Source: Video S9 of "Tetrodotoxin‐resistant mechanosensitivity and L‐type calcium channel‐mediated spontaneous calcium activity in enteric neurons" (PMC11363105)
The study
The authors image calcium in the ENS of explanted embryonic, fetal, early postnatal and adult mouse gut, apply drugs, and stimulate the gut wall mechanically.

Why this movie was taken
It belongs to the pinching tests at embryonic day 18.5 (probably duodenum; the caption does not name the segment). The same ENS area is pinched three times by hand with a blunt glass probe about 0.3 mm wide (estimated pressure about 400 Pa), as a check on whether wounding could account for what is seen. No drug is mentioned. The calcium reporter GCaMP6f (grey, brighter when calcium rises) is expressed in neural crest derivatives (Ht-PA::Cre; neurons, glia, progenitors); in about 20% of embryos it can also appear in smooth muscle. Single panel, spinning disk confocal, 10x objective, 2 frames per second, printed clock 0 to 154 s, scale bar 100 µm. A printed label marks pinches. Pinching can shift the sample out of focus.

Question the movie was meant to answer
How does the calcium signal in the ENS behave when the same area is pinched repeatedly?

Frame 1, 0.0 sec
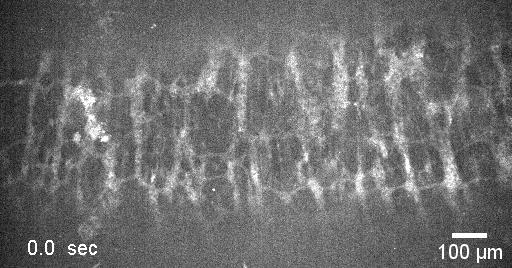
The enteric nervous system of this near-term gut is at rest before any pinch. Neural crest-derived neurons, glia and progenitors carry GCaMP6f, so its brightness reports cytosolic calcium, though expression level and focus also set the baseline. The cells have gathered into ganglia, elongated bands lying across the gut axis and joined by thin strands running along it. This ladder is probably the myenteric plexus, which lies between the circular and longitudinal muscle; the bands follow the circumferential direction of the circular muscle. The dark gaps are probably unlabelled muscle and other non-neural tissue.

In the mature gut, this network senses stretch and chemical cues, then excites or relaxes muscle through motor neurons. Deformation can raise calcium through mechanosensitive channels, or through firing that opens voltage-gated calcium channels; synapses or transmitter release could then spread the response. A torn membrane would also let calcium in, and repeating the pinch tests this: intact cells should recover and respond again, whereas damaged ones should stay bright or lose their response.

Most ganglia now show a dim, patchy baseline. One compact cluster toward one end of the segment is much brighter, perhaps from spontaneous activity, high reporter expression or unhealthy cells; a single frame cannot separate these.

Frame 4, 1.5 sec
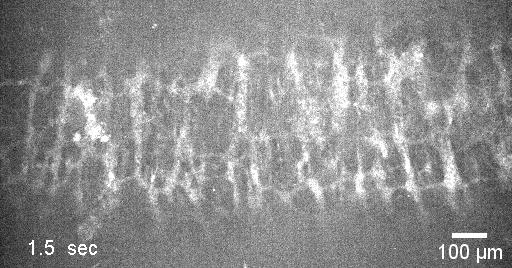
The enteric network is still unstimulated, with no pinch marked, and it shows no clear coordinated calcium response. At 1.5 s the ganglia look brighter, but so does the area outside the gut, where no labelled cells lie. The jump also comes within a single half-second step, so it is probably a change in stray or scattered light, perhaps from the approaching probe, rather than calcium entering every ganglion at once.

One possible exception is the end of a mid-segment ganglion, where a small spot already stands out at 1.0 s, before the general brightening. A few cells there may be raising their calcium spontaneously, but the change is close to the noise.

The ganglia and connecting strands hold their positions, so the wall is neither contracting nor visibly deformed. The very bright cluster stays steady, which makes a single brief transient less likely, though sustained firing, high reporter expression or damaged cells all remain possible.

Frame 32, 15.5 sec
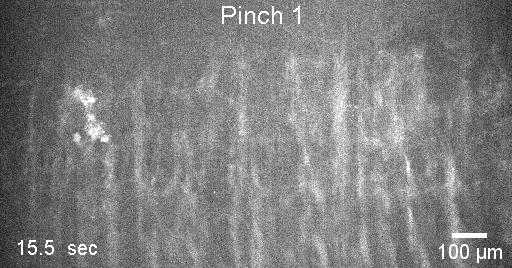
Before the pinch, small groups of cells raise their calcium spontaneously. A few cells near the far end of the segment brighten for about 2 s from 2.5 s. At one end of a ganglion far from the bright cluster, where it meets a longitudinal strand, GCaMP6f jumps at 5 s, stays high at 8.5 s and is fading, though still raised, at 13 s. GCaMP6f itself decays in under a second or so, so several seconds of signal probably means a burst of neuronal firing, or slower calcium release from internal stores, as in glia. Neighbouring ganglia do not follow, so this activity stays local.

Pinch 1 then deforms the wall: the ganglia draw out along the circumference, beyond the edge of the plexus seen earlier, as the tube is probably flattened or pulled. Their dimming is best explained by defocus, not falling calcium, and no calcium response can yet be read. The very bright granular cluster stays sharp and in place while the ganglia beside it blur and stretch, so it is probably not part of the plexus, but cells or debris lying outside it.

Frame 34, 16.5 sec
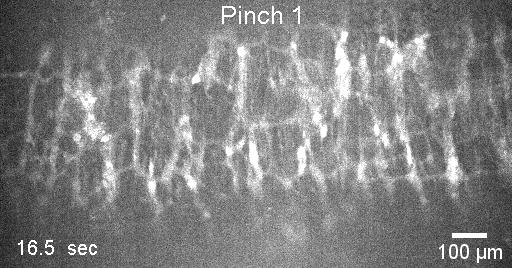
Once the probe lets go, the enteric network shows a widespread but patchy calcium rise. At 16.0 s the probe displaces the wall, and diffuse glare around it hides individual cells. By 16.5 s the wall has largely recoiled and the ladder is back in focus, with about a dozen newly intense cell clusters spread over many ganglia, and some connecting strands brighter than before the pinch. Refocusing alone would restore only the dim baseline.

Responding cells lie up to several hundred micrometres from the probe, with dimmer neighbours between them. Spread this far within about a second is too fast for a typical glial calcium wave, which leaves direct stretch of many cells, or firing along neurites. Sodium spikes are not required for a wide response: in the companion recording from E18.5 gut in tetrodotoxin, a pinch still lights the plexus over more than a millimetre within about 3 s. The whole wall moved here too, so direct mechanical activation is a likely cause, though the onset is hidden by the pinch and local spread is possible. Wounding at the contact alone would not readily explain this reach.

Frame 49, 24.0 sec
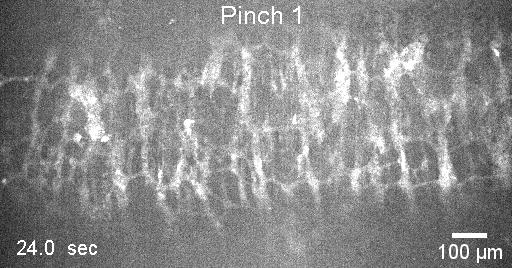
The enteric network is recovering from pinch 1, cluster by cluster. Most of the intense clusters fall to half within about 1.5 to 6 s. This is slower than GCaMP6f's own decay, so the cells are probably clearing calcium by extrusion and store uptake while some firing or release continues. Recovery argues against widespread membrane tearing. Stray light has been higher since 17.0 s, so ganglia that look above rest may already be near it.

The cells do not all follow one time course. In one mid-segment ganglion, a small cell or cell group brightens around 19 to 20 s and stays bright at 24 s, while the group beside it fades; another cell lights at about 20.5 s and one in an outer ganglion at 23.5 s. These could be late neurons or glia: in adult colon, glial calcium follows neuronal calcium by 2 to 3 s and outlasts it (PMC4639702). The reporter cannot distinguish these, and local damage is also possible.

The plexus also shortens along the gut, by about 4 to 5% between 16.5 and 20 s, ending some 3% shorter than before the pinch and staying so. Elastic recoil alone would only restore the resting length, so the longitudinal muscle has probably contracted, as the gut does in a companion pinch recording; passive compression against the window remains possible.

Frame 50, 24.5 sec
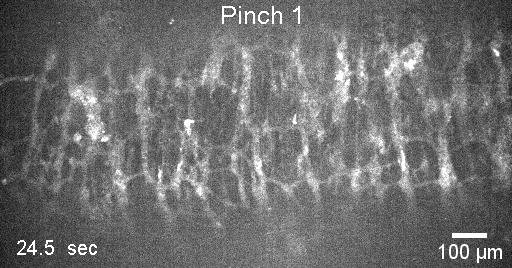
The enteric network shows no clear new calcium response in this half second; the recovery from pinch 1 simply continues. Ganglia, connecting strands and the unlabelled field outside the gut all darken together in one step, so stray light has fallen, reversing the rise at 17.0 s just after the pinch. Calcium clearance would dim only labelled cells, at rates that differ between clusters.

With less haze, cells that still differ from their neighbours are easier to pick out. Several groups within ganglia, a compact mid-segment cell or cell pair, and a cell in an outer ganglion remain bright, so calcium is probably still raised in some of them, although uneven reporter expression or cell packing could give the same pattern. The ganglia hold their positions, so the lengthwise shortening that followed the pinch persists but does not grow, and there is no new pinch.

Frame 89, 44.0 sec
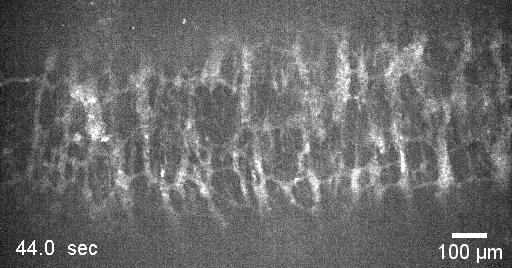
The plexus has moved from its shared response to pinch 1 into scattered, cell-by-cell calcium activity. The compact mid-segment cell or pair that brightened at 19 to 20 s fades between 31 and 34 s, and two other small bright spots, one mid-segment and one in an outer ganglion, are lost by about 31 s. Recovery after more than 10 s argues against lasting membrane rupture in these cells.

New transients also begin late. A cell at the tip of a short branch off a longitudinal strand brightens by 28 s, stays high to 37.5 s and is nearly dim by 44 s. By 41 s a nearby spot on the same strand has lit up. Such slow, unsynchronised events fit glia releasing calcium from stores, perhaps relayed by ATP, better than a volley of firing, but prolonged neuronal bursting is possible. Starting over 10 s after release, they may also be spontaneous.

Most ganglia hold a stable, uneven brightness and position, probably near baseline, with no visible contraction.

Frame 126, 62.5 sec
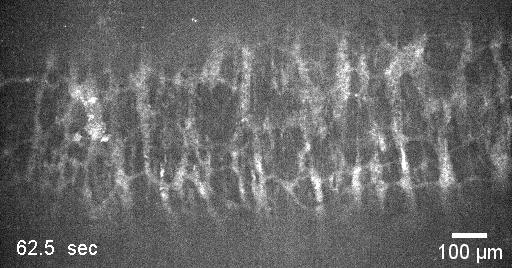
Between pinches, the enteric network stays in a state of sparse, local calcium activity, with no shared rise across the plexus. A small cell group near the end of a mid-segment ganglion brightens at 47 s and has faded by 50 s, when a spot in a neighbouring ganglion stands out. A ganglion farther along is brighter near one end at 47 s, dims, then shows a raised spot higher up at 59.5 s. On the opposite side of the gut, one narrow cell is bright only around 59.5 s.

These rises last no more than a few seconds and, unlike the response at 16.5 s, do not recruit neighbouring ganglia. They probably reflect brief spontaneous bursts in single neurons or small groups, resembling the activity before pinch 1, though glial store release cannot be excluded. More than 40 s after release, a direct effect of the pinch is less likely, and cells that still switch calcium on and off argue against widespread injury.

Most ganglia keep their uneven baseline. Fine strands look slightly sharper by 62.5 s, probably from a small focus shift, with no clear contraction.

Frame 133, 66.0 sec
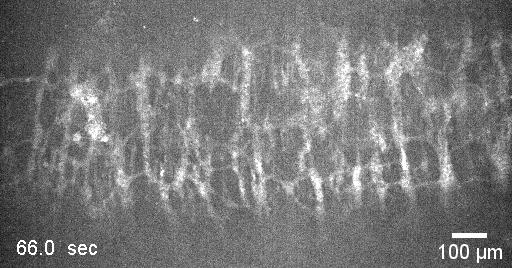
The enteric network stays near rest about 50 s after pinch 1, with no new shared calcium response. Ganglia, the unlabelled spaces between them and the field outside the gut all brighten in one step at 63.0 s, then dim somewhat by 66.0 s. Calcium entry would brighten only GCaMP6f-expressing cells, and a plexus-wide volley would make active clusters stand out from their neighbours. Here the added light lowers contrast instead, so it is probably stray light, as at 1.5 s, perhaps from the probe being brought back.

The brighter ganglion ends keep much the same pattern throughout, which favours stable differences in reporter expression, cell packing or resting calcium over bursts of firing. Smaller local changes are no larger than the noise. The ganglia and strands hold their positions, so the wall is neither contracting nor visibly deformed. This quiet state is a useful baseline for the next pinch, but does not itself show whether the cells can respond again.

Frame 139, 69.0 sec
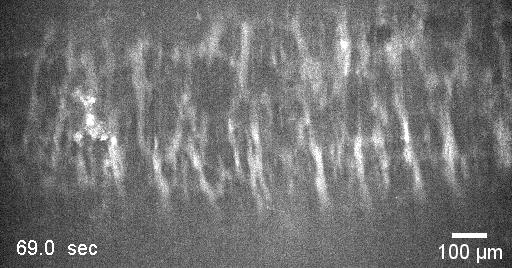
The gut wall is being deformed again, probably by the start of pinch 2, although no pinch label is showing yet. Until 68.0 s the enteric network stays at rest, with no shared calcium rise. At 68.5 s a few ganglion ends smear beyond the gut edge, and by 69.0 s the whole plexus has shifted about 80 µm across the gut axis, toward the opposite flank. Ganglia smear into streaks and the longitudinal strands almost vanish, as expected from motion and defocus. Motion this abrupt and widespread fits the probe pushing or rolling the tube better than smooth muscle contraction.

Some ganglion ends look brighter, notably one beside the very bright cluster. Calcium may already be rising there, but rolling could equally bring more labelled cells into focus, so whether the network responds again must wait for recoil. The small spots of the very bright cluster stay put as ganglia move past, supporting the view that they lie outside the plexus.

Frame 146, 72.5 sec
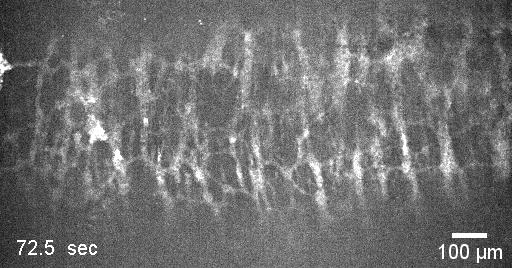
The gut wall settles into a displaced position, and a few enteric cells respond to this milder deformation, without a shared rise like that at 16.5 s. By 69.5 s the ganglia and longitudinal strands are back in focus, then the plexus creeps back slowly, still about 40 µm from where it lay before. Pinch 1 displaced the wall more violently, so this is probably the probe nudging or rolling the tube.

Near the segment's end, the ganglion just below the granular cluster and a compact cell in a neighbouring ganglion are clearly brighter than the same structures at 68.0 s, and stay so to 72.5 s. Mid-segment and distant ganglia return close to their earlier brightness, so general refocusing is an unlikely cause. A ganglion now entering at the segment's end, at the tip of a longitudinal strand, is intensely bright as well, though it was out of view before. Calcium has therefore probably risen in these cells, perhaps because strain was greatest there or because they have a low threshold. Mild displacement seems too weak to recruit the whole network. The granular cluster keeps its place as responding cells pass beneath it, which changes its apparent outline.

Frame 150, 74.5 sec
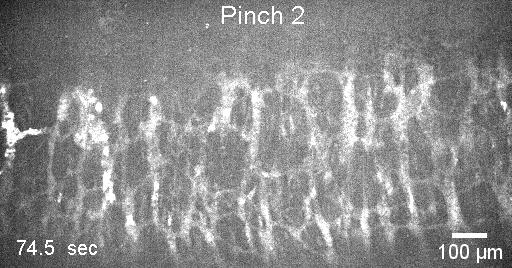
Pinch 2 makes the enteric network respond again, most strongly near the segment's end. The probe drags the wall across the gut axis at 73.0 to 73.5 s, smearing the ganglia. When focus returns at 74.0 s, many small cells and ganglion ends are bright, and some already dim by 74.5 s. The longitudinal strand leaving the bright end ganglion is most convincing: already in focus but faint before the pinch, it now shines and stays bright at 74.5 s. Its neurites or glia have therefore gained calcium within 1.5 s. The end ganglion itself was bright beforehand, so it does not count as a new responder.

Elsewhere, the tube stays displaced by about 170 µm across its axis and probably rolled, so a newly focused face could contribute to the brightening in ganglia toward one edge. A second response argues against lasting wounding, since injured cells should respond less. Firing spreading along neurites and direct stretch both remain possible. The granular cluster stays in place as the ganglia move past.

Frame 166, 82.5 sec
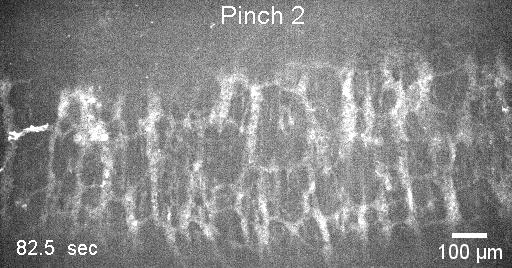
The enteric network is recovering from pinch 2, and this fading confirms that the brightening was largely a real calcium response. The ganglion at the segment's end is intensely bright, cell by cell, until about 77 s, fades to scattered spots by 79 to 80 s, and is nearly dim at 82.5 s. The ganglion arm below the granular cluster halves over about 8 s, and the tip of a ganglion farther along also fades. Ganglia stay in focus and move little, so cells are probably clearing calcium. The pace is similar to or slower than after pinch 1, and argues against widespread wounding.

The longitudinal strand beside the end ganglion behaves differently, staying very bright for over 8 s. Its lit stretch also lengthens away from the ganglion by about 30 µm between 74.5 and 80 s. Such a creep, roughly 6 µm per second, is far too slow for an action potential and fits calcium spreading within, or between, glia or processes. Local damage cannot be excluded unless it recovers. A small spot nearby lights only at about 79 s and stays on, probably a delayed or spontaneous response.

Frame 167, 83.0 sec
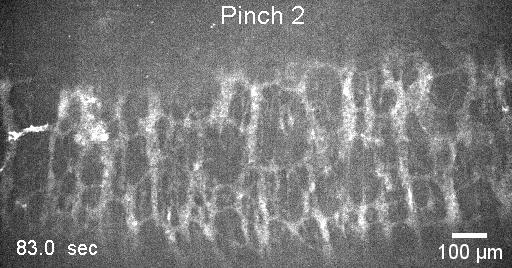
The enteric network shows no clear new calcium response in this half second, and recovery from pinch 2 continues. Ganglia, the unlabelled tissue between them and the field outside the gut all dim in one step, so stray light has probably fallen, as at 24.5 s. After both pinches the light came up within about a second of release (17.0 and 74.5 s) and fell roughly 8 s later, which fits the handling of the probe rather than the physiology of the plexus. The fading of the end ganglion came before this step, so it still counts as calcium recovery.

With less haze, thin strands linking the ganglia are easier to trace, including one arching between two mid-segment ganglion ends; a slight focus shift may also help, so this need not mean new activity. The longitudinal strand beside the end ganglion stays intensely bright despite the lower light, about 9 s after it lit up. Prolonged calcium release or firing, or local damage, remains possible there. The wall holds still, with no visible contraction.

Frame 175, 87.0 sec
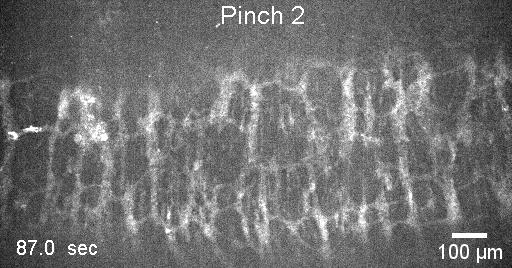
Calcium in the longitudinal strand beside the end ganglion is beginning to recover, about 10 s after it lit up with pinch 2. At 83.0 s the strand shines as a thick, nearly continuous line. It thins over the next seconds, and by 87.0 s a spot near the ganglion and a short mid-segment remain brightest, while the part farther from the ganglion has dimmed. Neighbouring ganglia hold their brightness, so this is not another fall in stray light. Its neurites or glia are probably clearing calcium unevenly along their length, through extrusion and store uptake. This weakens the case for local rupture, although small damaged sites could still explain the parts that stay bright.

Elsewhere, the plexus has largely settled. Ganglia and strands keep the same uneven pattern and position, with no new shared response or contraction. The lasting differences between ganglia therefore probably reflect reporter expression, cell packing or resting calcium rather than the tail of the pinch response.

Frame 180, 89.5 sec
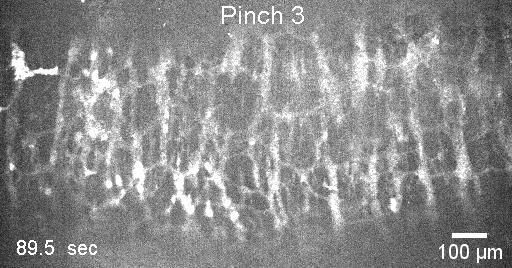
Pinch 3 makes the enteric network respond again, with the strongest calcium rise so far. At 87.5 s the deformed wall is blurred, but its ganglia are already intensely bright. At 88.0 s focus returns, and the end ganglion and its longitudinal strand shine again, although the strand was fading at 87.0 s. A third response in this network argues against cumulative wounding, and the re-brightened strand was probably not ruptured.

The most intense cells form a branching chain at ganglion ends along one gut edge, while ganglia farther along brighten less. The wall has swung back about 150 µm, to within some 35 µm of where it lay at 66 s. The same ganglion ends were then in view and dim, so their brightness is a true calcium rise rather than new focus. About three times more of the plexus is intensely bright than in that resting view, and about twice as much as at 16.5 s. Parts of the chain dim and narrow by 89.5 s despite added haze, suggesting that calcium clearance has begun. The patchiness may reflect local stretch near the probe or differing excitability; spread between connected cells is also possible.

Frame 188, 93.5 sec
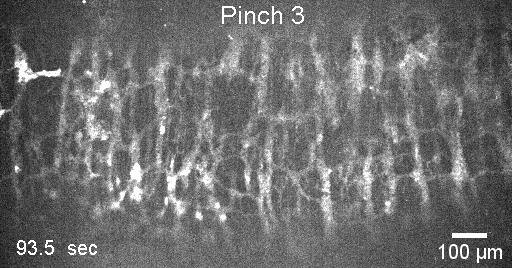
The enteric network is beginning to recover from pinch 3, but unevenly. While the haze is still high, the branching chain at the gut edge breaks up by about 91 to 92 s: its linking stretches dim, whereas several compact cells stay bright to 93.5 s. A bright spot at a nearby strand junction also fades. Neurites, with little volume relative to their membrane, may clear calcium faster than cell bodies, or these cells may still be firing or releasing calcium from stores. The end ganglion and its strand remain intense, as the strand did after pinch 2, so slow recovery seems to be a repeatable property of these cells. Local damage is not excluded until they fade.

The chain also shifts about 10 to 25 µm toward the end ganglion, quickly at first and then more slowly, while ganglia on the opposite edge and the far end move less. This fits viscoelastic recoil, though a small local muscle contraction is possible. The sudden, shared darkening at 93.5 s is again stray light, not calcium clearance.

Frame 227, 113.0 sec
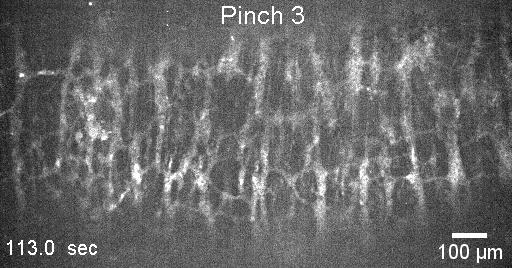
The enteric network has largely recovered from pinch 3, and its slowest cells now clear their calcium too. The compact cells at the gut edge fade between about 97 and 106 s, and the branching chain dims but keeps its shape, so its remaining brightness may be resting signal. The end ganglion falls to half by about 101 s. Its strand switches off piece by piece, the stretch nearest the ganglion by about 104 s and the next by about 111 s, leaving a thin, beaded line at 113 s, some 25 s after it lit up. Such stepwise loss suggests that several processes or cells lie in line, each with its own recovery time. Recovery of even these intense responders argues against lasting membrane rupture; prolonged firing or slow store release, perhaps in glia, fits better.

A ganglion-strand junction farther along, already fairly bright, becomes slightly brighter around 110 s and stays so at 113 s, perhaps a local spontaneous event. Ganglia near the chain draw about 10 to 20 µm closer along the gut, slowly enough for viscoelastic recoil or weak longitudinal muscle shortening.

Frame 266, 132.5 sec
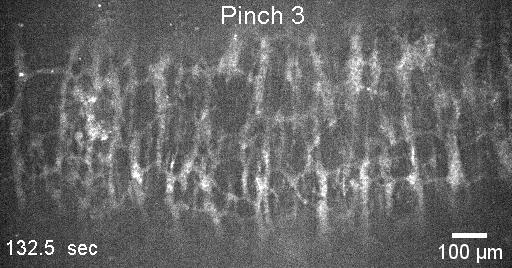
The enteric network finishes recovering from pinch 3 and returns to a quiet, uneven baseline, with no new shared response. The last slow responders clear their calcium. A short oblique strand leaving a ganglion end at the gut edge, still bright at 113 s, fades over about 116 to 123 s and can hardly be traced at 132.5 s. The neighbouring branching chain dims gradually while keeping its shape, and the end ganglion's strand becomes fainter still, leaving one bright point at the ganglion. Recovery some 30 to 45 s after the pinch fits a slow tail of store release or firing, and weakens the case for lasting rupture in these strands.

Local activity has not stopped. A small spot beyond a ganglion tip, farther along the same gut edge, lights at 118.5 s and is gone by about 123 s, a clear transient that its neighbours do not share. It starts 30 s after the pinch, so it is probably spontaneous. The junction that was slightly brighter around 110 s remains bright, so much of its signal is probably baseline.

Some mid-segment ganglia shift about 10 µm along the gut, while distant ganglia barely move. This is probably slow settling or slight rolling of the tube; a weak muscle contraction or relaxation remains possible.

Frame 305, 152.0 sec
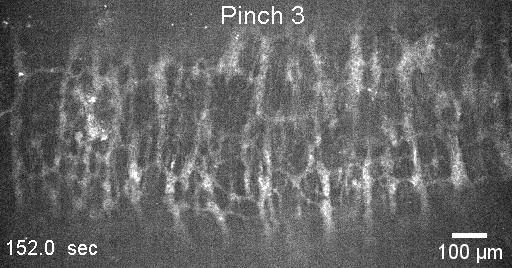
The enteric network stays quiet about a minute after pinch 3, with no new shared calcium response. Most ganglia keep their uneven brightness, and the end ganglion's strand stays faint, with the one bright point beside it. Because this pattern outlasts the response, it more likely reflects reporter expression, cell packing or resting calcium.

Small cells still switch calcium on locally. Between about 142 and 148 s a spot stands out at a ganglion end along the edge opposite the branching chain, and another in a ganglion near the bright junction; a third appears within the chain itself from 145.5 to 148.5 s. All are weaker by 149 s. Neighbours do not join, which is consistent with brief spontaneous firing or store release. In the chain, the transient shows that a region strongly activated by pinch 3 can still raise and clear calcium.

Mid-segment ganglion tips at the gut edge shift about 9 µm away from the end ganglion, mostly between 135 and 145 s, and the farther tips follow by a similar amount by 151 s, while the opposite edge holds. Such late, staggered movement suggests weak muscle activity or slight rolling, since elastic recoil should have slowed by now. Overall, three responses with recovery argue against wounding as the main cause, although small injuries remain possible.

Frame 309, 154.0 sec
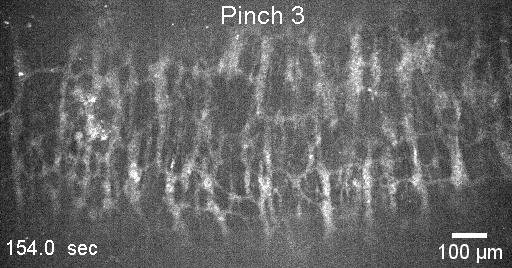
The enteric network ends the movie at rest, about 65 s after pinch 3. Over these 2 s its ganglia and strands keep the same uneven GCaMP6f pattern. No cell group brightens or fades beyond the noise, and the ganglia hold their positions, so the slight drift seen just before has paused and no contraction is visible. The end ganglion's strand stays faint with its one bright point, which is therefore probably resting signal rather than a lingering response.

This stable endpoint supports the main reading: the network responded to all three pinches, and even its slowest cells recovered, which is hard to explain by widespread wounding. After pinches 1 and 3 nearly the same face of the gut was in view, and the third response was the larger, so there is no sign of fatigue; after pinch 2 the tube had rolled, so that response cannot be ranked. Differences in probe position could still mask weak fatigue or sensitisation. The movie alone cannot separate direct stretch from neuronal spread, but a wide pinch response persists in the companion recording with tetrodotoxin, so sodium action potentials are not essential.

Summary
The enteric plexus forms a ladder of ganglia and strands whose neural crest-derived cells raise calcium when the gut wall is deformed, then clear it, probably by extrusion and store uptake. Before stimulation, activity is sparse and local (about 2.5 to 14 s). Pinch 1 deforms the wall at 15.5 to 16.0 s; by 16.5 s about a dozen intense clusters spread over many ganglia, and most halve within 1.5 to 6 s. The plexus then shortens to about 3% below its resting length, probably through longitudinal muscle. Scattered transients follow, without a shared rise. A milder displacement at 68.5 to 69.0 s activates a few cells near the segment's end. Pinch 2 evokes a second response at 74.0 s, which largely fades by 82.5 s, although one strand remains bright. Pinch 3 evokes the strongest response at 87.5 to 88.0 s. Compact cells fade by about 106 s, the slowest strands by 113 to 132 s, and the network is quiet at 154.0 s. The fast, wide onset suggests direct activation of many stretched cells: a companion recording in tetrodotoxin shows a wide response too, so sodium spikes are not essential. Slow tails could be glial release or prolonged neuronal calcium.

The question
The ENS responds repeatedly: calcium rises with pinch 1 (16.5 s), pinch 2 (74.0 s) and pinch 3 (87.5 to 89.5 s), then falls each time. The third response is not weaker: intensely bright area is about twice that after pinch 1, in nearly the same view, even though it comes only about 14 s after pinch 2. Responses that return and recover (24.0, 82.5, 113.0 and 154.0 s) argue against wounding as the main cause, though small injuries remain possible. The movie answers clearly that the network can respond again, but only partly how response size changes: onsets are hidden by motion, stray light shifts brightness, the probe was placed by hand, and the tube rolled at pinch 2.

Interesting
1. The end ganglion's strand stays bright for about 10 s after pinch 2 and up to 25 s after pinch 3. After pinch 2 its lit stretch creeps outward at roughly 6 µm per second, and after pinch 3 it switches off piece by piece. This slow behaviour fits store release in glia or processes better than action potentials. The timing is fairly certain; the cell type is not. Neuron- or glia-restricted GCaMP and store depletion would help separate these.

2. The displacement at 69.0 s brightens a ganglion beside the granular cluster and a nearby cell, while distant ganglia stay unchanged; the end ganglion is already bright as it enters view. Milder deformation may therefore recruit cells locally. I am fairly confident for the two tracked sites, less so for the end ganglion. Calibrated indentation with its position tracked could test for a threshold.

3. Small groups brighten for seconds without recruiting neighbours, before pinch 1, between pinches (45 to 61 s) and late after pinch 3 (118.5 to 123 s and around 145 s). This may be spontaneous activity in an immature circuit. I am moderately confident for the clearest events. Long unstimulated recordings, with and without tetrodotoxin or purinergic blockers, would test this.

